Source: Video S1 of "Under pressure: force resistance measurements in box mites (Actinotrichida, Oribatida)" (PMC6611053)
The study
The authors built a small 3D printed test bench to measure how much compressive force living mites resist. They compare two groups of box mites, Euphthiracaroidea and Phthiracaroidea (including Steganacarus magnus), which can retract their legs and close up, with the soft-bodied mite Archegozetes longisetosus.

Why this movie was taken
It shows selected tests from all four taxa, one after another, after a title card. A single living mite is pinched between the pyramidal extension of the base plate (below) and that of a container (above). Water is slowly added to the container, increasing the load until the breaking point. Box mites lie on their side, A. longisetosus on its back; a tiny drop of water holds them in place. Filmed through a stereomicroscope at 60 frames per second, without fluorescent markers. Text in the movie gives further descriptions; a label such as "1x" is probably playback speed. No scale or elapsed time is stated; the order of the clips is not known from the paper.

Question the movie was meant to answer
How does the body of each kind of mite behave as the load on it increases?

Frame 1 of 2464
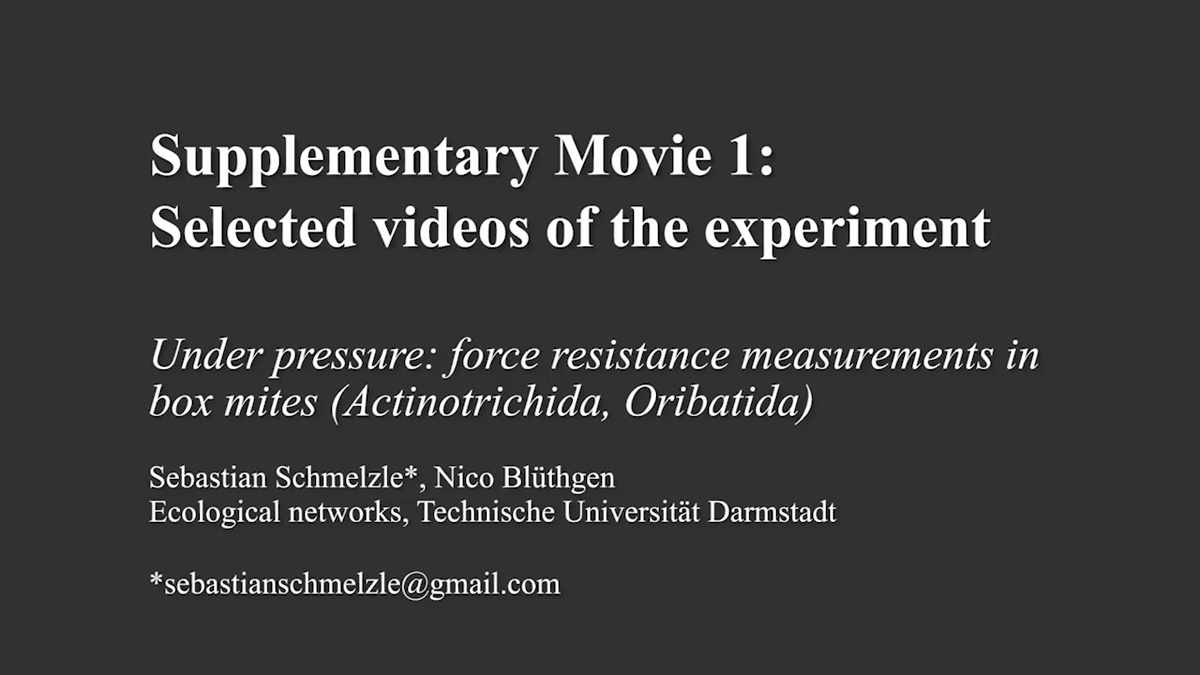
The system is the armoured body of an oribatid mite, a cuticle shell enclosing muscles, gut and haemolymph. Box mites defend themselves by ptychoidy: they pull the legs and their soft base into the body, then swing the shield over the front of the body (prodorsum) down like a lid against the rear shell (notogaster). From other work, this cuticle is hardened, often with mineral. Muscles that deform the body wall raise haemolymph pressure to push the legs out again, so the same shell must be movable in places yet resist a predator's bite. Phthiracaroidea and Euphthiracaroidea differ in how their ventral plates join the notogaster, which probably affects how each shell shares a load. *Archegozetes longisetosus* cannot enclose its legs and has softer cuticle, making it the contrast case.

The rising squeeze probes where each body yields: by elastic flattening, by movement at the joints between plates, or by sudden fracture of the shell. Fluid-filled tissue barely compresses, so a squeezed mite should bulge elsewhere or leak.

No mite is under load yet. The movie opens on its title card, so posture, leg retraction and the intact shape of the shell cannot be judged until the first clip.

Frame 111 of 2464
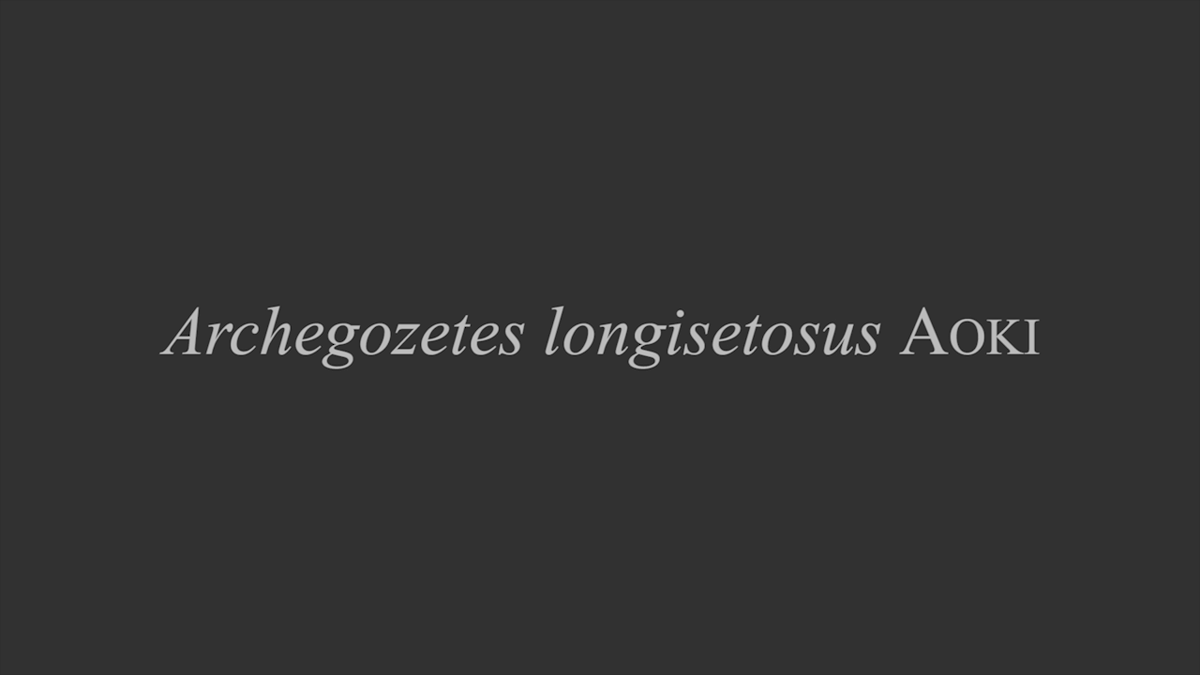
*Archegozetes longisetosus*, the soft-bodied contrast species, is named first, so the series starts with the mite that cannot shut its legs inside a shell. No animal has appeared yet, and nothing about its response to load can be read.

From other work, this is a parthenogenetic, tropical oribatid kept as a laboratory model. Its defence is largely chemical: a pair of oil glands opening on the flanks of the hind body releases repellent secretion when the mite is disturbed. It can therefore probably afford a more pliable cuticle than a box mite.

Lying on its back, it will take the load between its dorsal shield and its ventral side, where the legs and the genital and anal plates sit. If its cuticle is as compliant as expected, the body should flatten and bulge sideways early, before any rupture, with the legs left exposed.

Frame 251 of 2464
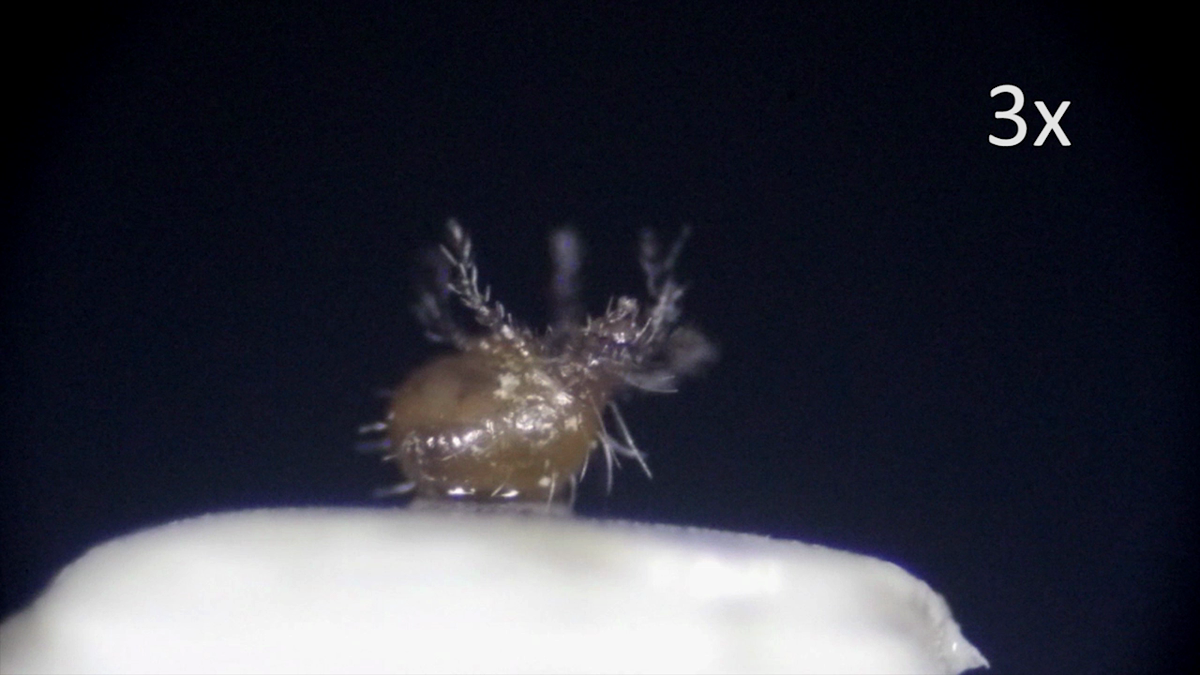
The living *Archegozetes* is searching for a foothold before any load reaches it. It lies on its back, held by the water film under its dorsal shield, and no upper plate touches it yet. Its legs keep waving, separately rather than in a fixed walking pattern: one folds back along the flank of the hind body, then lifts again while others reach upward. This is probably a righting response, driven by the loss of contact under the leg tips.

Such movement requires working nerves and muscles. In other mites, muscles flex the leg joints and haemolymph pressure helps extend several of them, so the reaching legs suggest that the body cavity is intact and pressurised.

The hind body stays rounded and its outline barely changes, giving the unloaded shape for comparison. The legs remain outside throughout, as expected for a mite without ptychoidy. The playback label rises from 1x to 3x, so faster strokes from here need not mean stronger struggling.

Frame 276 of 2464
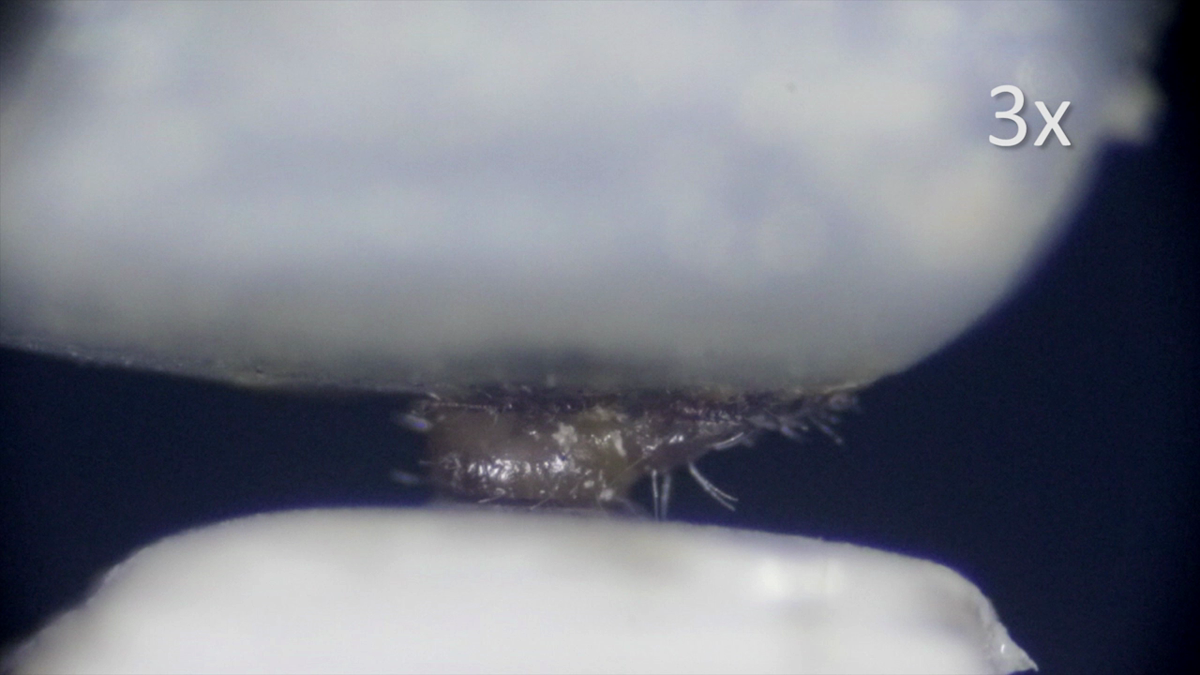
The *Archegozetes* body yields as soon as the upper plate lands, flattening without visibly breaking. The legs are still waving as the plate approaches, and one reaches up to it. They are then pushed down and splayed along its underside, so they bend out of the way rather than prop it up. A front leg still hangs free just after contact, then shifts up against the plate, perhaps the mite's own movement.

The hind body loses roughly a quarter of its visible height, though the plate edge may hide some of it. The raised front of the body is pressed level, probably by bending at the flexible junction with the hind body. The hind body lengthens little in side view, so the displaced haemolymph and gut probably bulge toward or away from us, or into the front body.

Flattening is quick at contact, then nearly stops, which suggests that stretched cuticle and rising internal pressure now balance the load. No tear or leak is visible; the darker body is probably shading by the plate.

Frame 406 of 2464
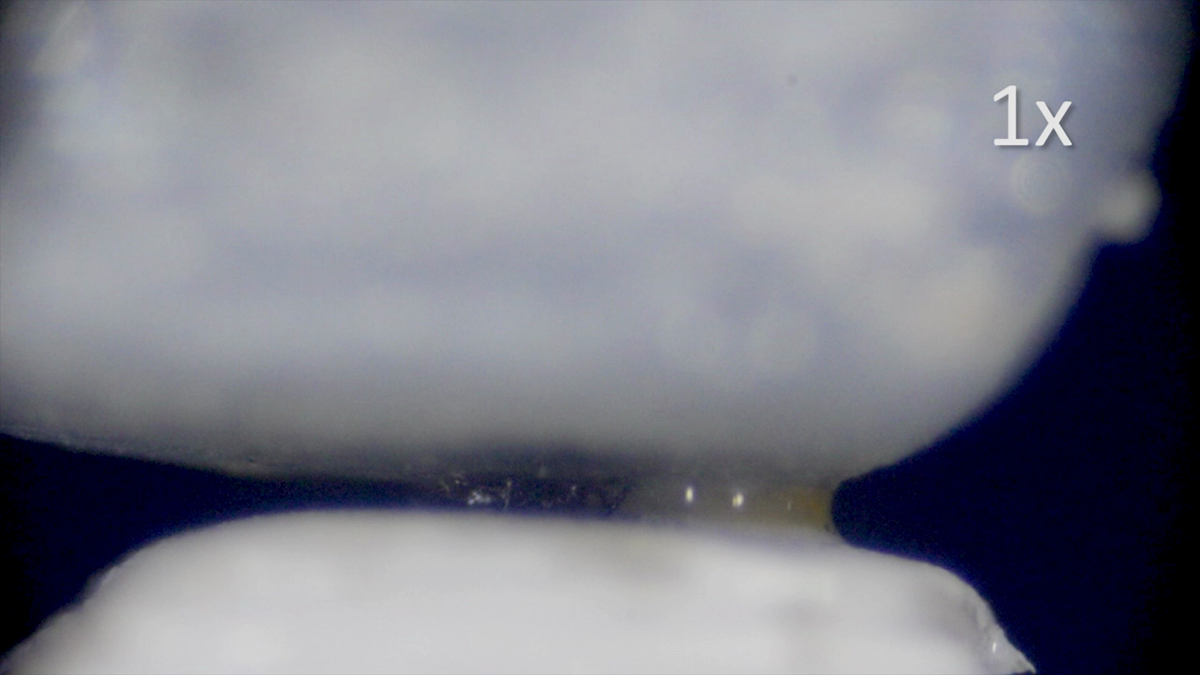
The *Archegozetes* body first gives way slowly while the mite is still alive, then fails suddenly and its fluid contents burst out toward the front. Under the growing load the plate sinks gradually by roughly another sixth of the body's height, mostly in the earlier, faster-played part, so the soft body keeps yielding before it breaks. Most legs stay pinned along the plate, but a front leg swings free ahead of the body and then returns, probably a struggle showing that nerve and muscle still work.

The collapse comes within 5 frames at the 1x label: the remaining body height drops by more than half, and the legs disappear from view. A yellowish-brown fluid now bridges the plates ahead of the crushed hind body. It is probably haemolymph mixed with gut contents, perhaps with oil-gland secretion and some of the mounting water. Little appears behind the animal, so the breach probably lies at the soft leg bases, the junction between front and hind body, or the mouthparts, though the tear itself is hidden.

This fits a pressurised body: trapped fluid carried the load through stretched cuticle, and once that tore, the support was lost. The flattened remains then barely change, with no visible recoil or leg movement.

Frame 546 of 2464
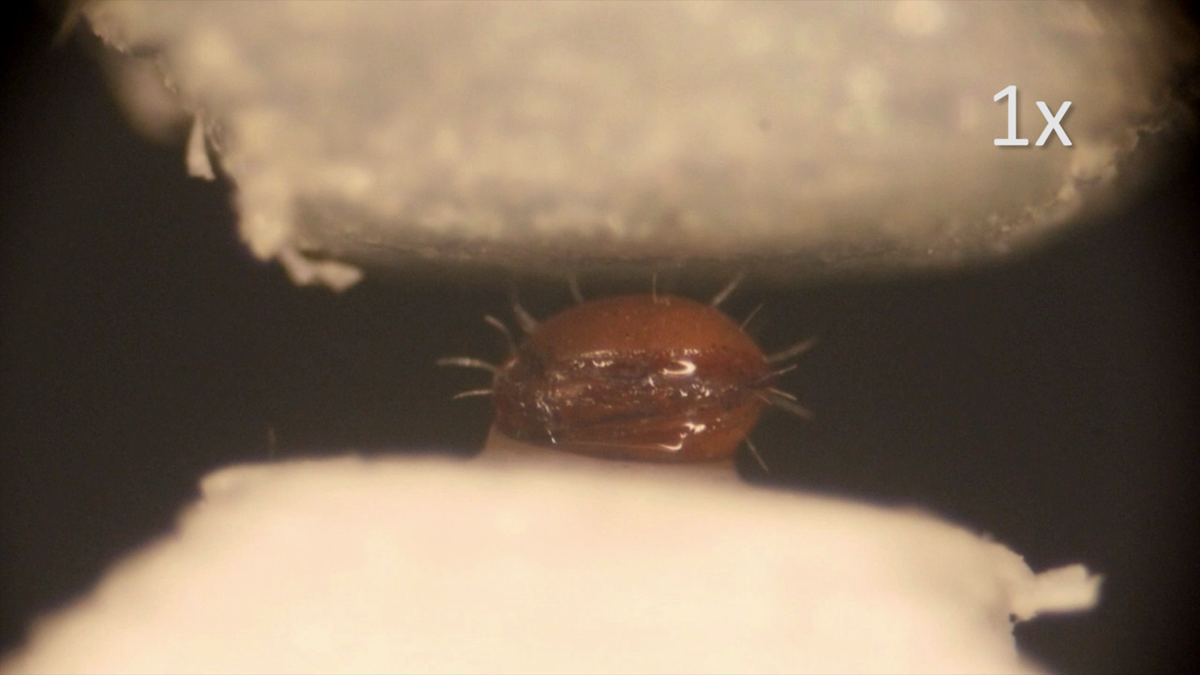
The euphthiracaroid box mite meets the threat already shut: no leg projects and nothing stirs as the upper plate descends, whereas *Archegozetes* kept its legs waving until contact. This fits completed ptychoidy, with muscles holding the prodorsum against the notogaster, though the closing movement itself is not shown. The stiff projections around the body are setae, probably touch-sensitive hairs of the notogaster. The plate comes close to the uppermost ones, but the shell keeps its rounded outline, so no load is evident yet.

The mite lies on one flank, and the ridged, glistening strip between the two smooth flanks is probably its narrow ventral plates, facing us. From other work, Euphthiracaroidea raise haemolymph pressure by drawing the notogaster's sides together, with these ventral plates folding between them. The coming squeeze therefore acts along an axis the shell already flexes, so the flanks may first close along this strip before the cuticle breaks.

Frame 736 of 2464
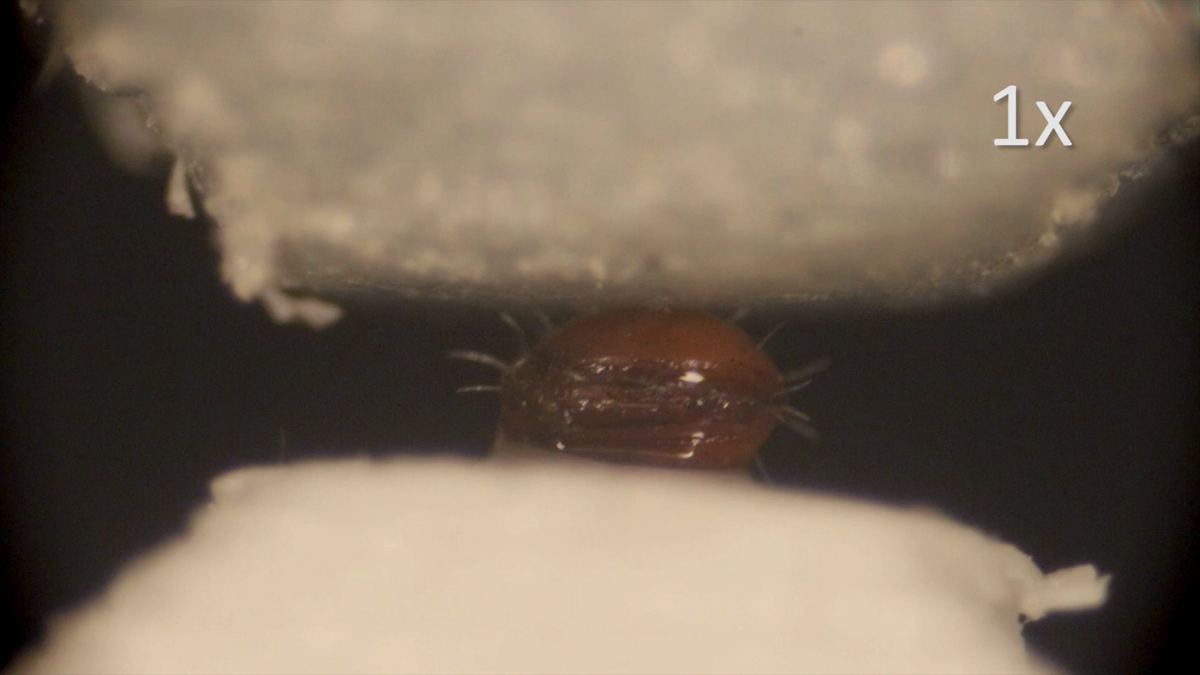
The closed euphthiracaroid shell now carries the load with almost no visible change of shape, a stiff response compared with *Archegozetes*, which lost about a quarter of its visible height at contact. The upper plate meets the upper flank early in this interval, and the setae there bend or disappear beneath it, while those at both ends still project. Pressing then continues, partly at the 3x label, yet the plate sinks by less than about a twentieth of the body's height and the body barely widens.

The ventral strip stays about as wide as before, so the expected closing of the flanks has not visibly begun. Muscles bracing the plates, trapped haemolymph and the stiffness of the domed notogaster could all resist it; the movie cannot separate them. A small dent under the plate edge could also be hidden.

No legs emerge, no plates gape, and no crack or leak appears. The mite probably remains locked in ptychoidy, though its stillness alone cannot distinguish active muscle tension from passive clamping by the plates.

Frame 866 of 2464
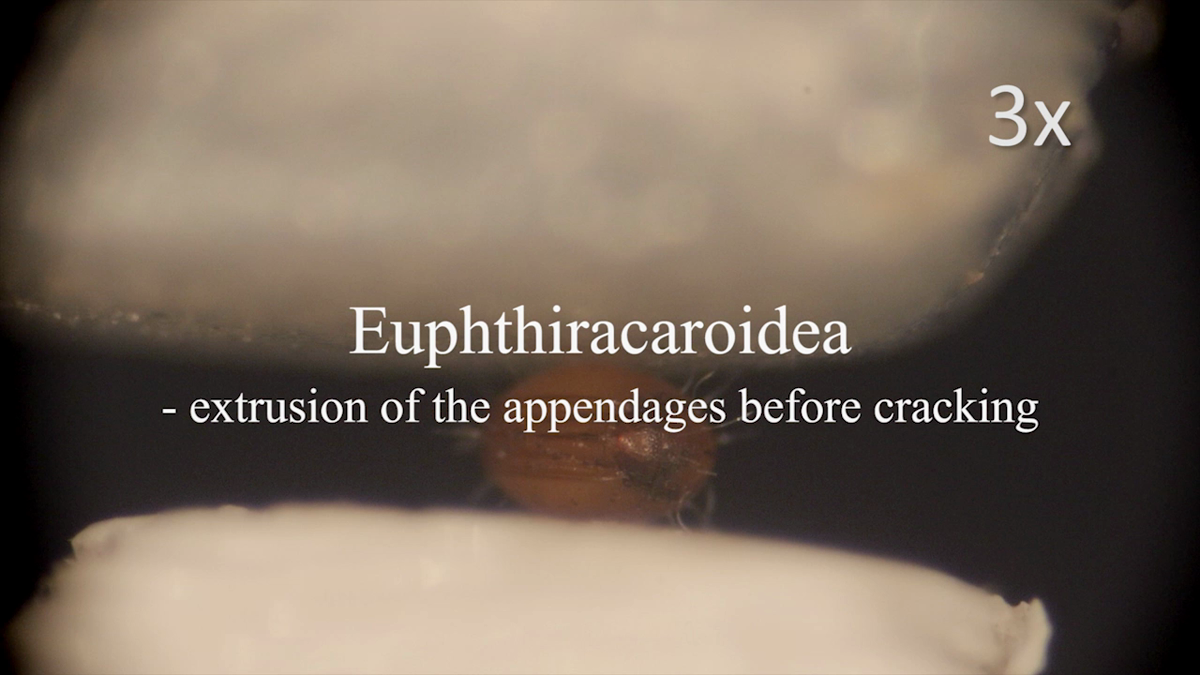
The first euphthiracaroid shell fails abruptly: it keeps its domed shape at the start of this interval, yet within 5 frames at the 1x label only a thin, dark, glistening remnant lies between the plates. With so little flattening beforehand, this looks like brittle fracture or buckling of hardened cuticle. Once the dome breaks, it can no longer spread the load, and the soft tissue inside offers little support. The starting point is hidden, so a crack in the notogaster and a failed plate joint both remain possible. No legs were seen to emerge before the collapse.

A second euphthiracaroid now stands rounded and apparently intact, its flanks above and below the ventral strip. The caption announces that its appendages will be extruded before cracking, though no leg can be clearly made out yet. Squeezing the flanks together probably imitates the mite's own way of raising haemolymph pressure, so the load itself could force the legs out against the closing muscles.

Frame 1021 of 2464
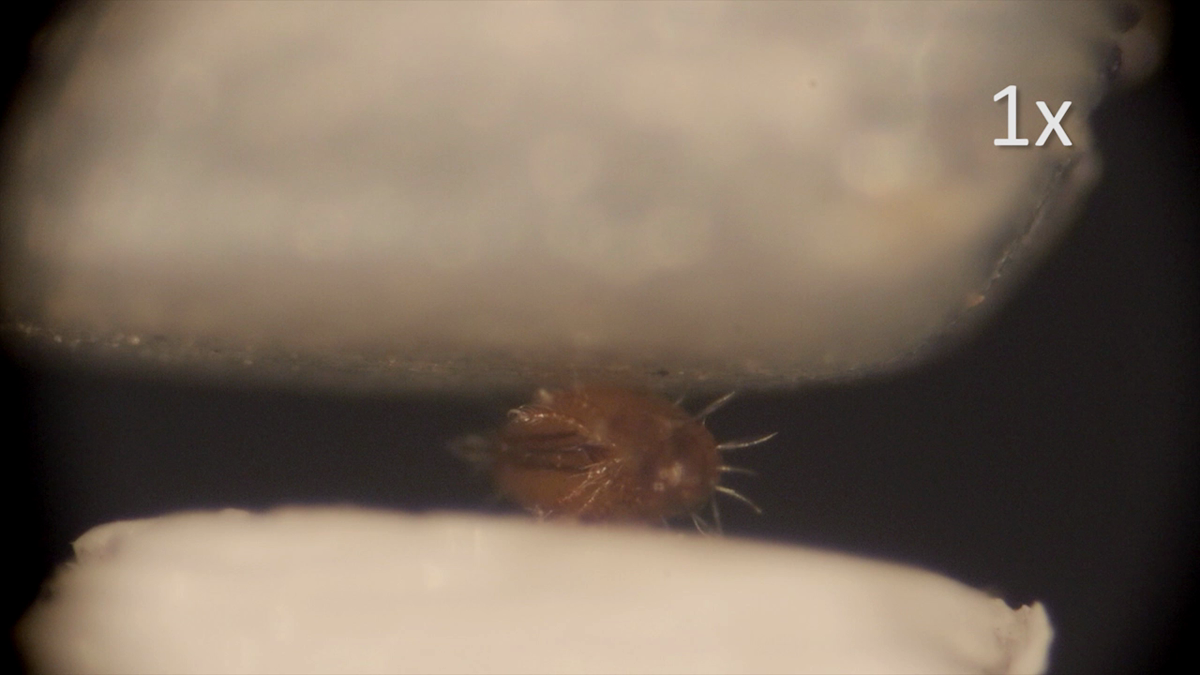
The second euphthiracaroid loses its closed state before its shell visibly fails: the appendages burst out within about 10 frames at the 1x label, after the body had held nearly the same rounded shape under the plate. The legs now fan backward over the ventral strip in two groups, one toward each flank, and the prodorsum that covered them has apparently swung open.

As the legs emerge, the upper plate drops by only about a twentieth of the body's height, and the notogaster stays domed without a visible crack or leak. Squeezing the flanks therefore probably raised haemolymph pressure until it overcame the muscles holding the lid and legs in, a forced version of normal leg extension. Well before the burst, a pale patch had already appeared where lid and ventral plates meet and then persisted, perhaps soft membrane starting to be exposed as the seal loosened. At the same moment as the legs, a pale, blunt, paired shape appears at the hind end where only setae showed before; it may be soft genital or anal tissue pushed out by the same pressure, or setae seen at a new angle. Muscle fatigue or active opening by the mite could also contribute. Unlike in the first euphthiracaroid, the closure here yields before the dome, leaving the soft leg bases exposed.

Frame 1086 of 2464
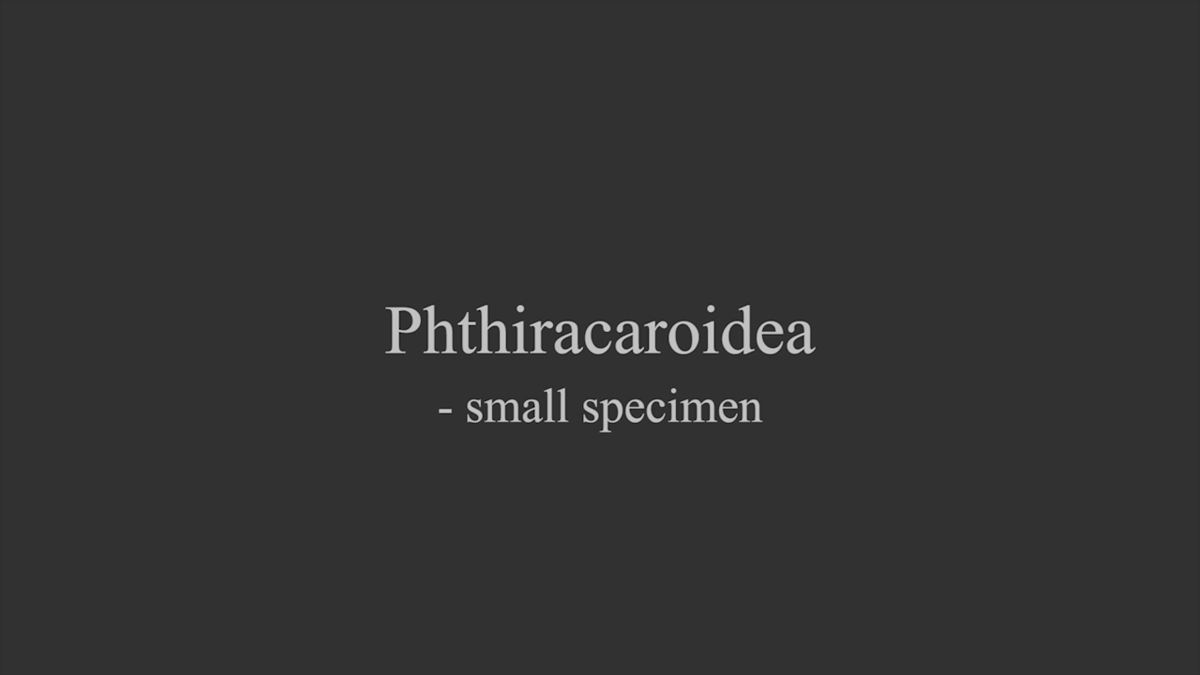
The second euphthiracaroid's shell collapses soon after its legs are forced out, so losing closure did not by itself bring the dome down. Within 5 frames at the 1x label, the rounded body becomes a thin, dark remnant, with legs and setae no longer distinguishable. As in the first euphthiracaroid, so little prior flattening suggests fracture or buckling of hardened cuticle, though the crack is hidden.

Translucent fluid now bridges the plates beyond the front end, the end where the lid had swung open, probably haemolymph and gut contents, perhaps with mounting water. The opened front and its soft leg bases may therefore have been the easiest way out, but flow along the plates could mislead. The remains then stay still, with no recoil.

A small phthiracaroid is named next, but not yet shown. From other work, its broad ventral plates move in and out to change haemolymph pressure while the notogaster stays more rigid, so squeezing its flanks should probably meet less built-in flexibility. Size itself may also affect the breaking force.

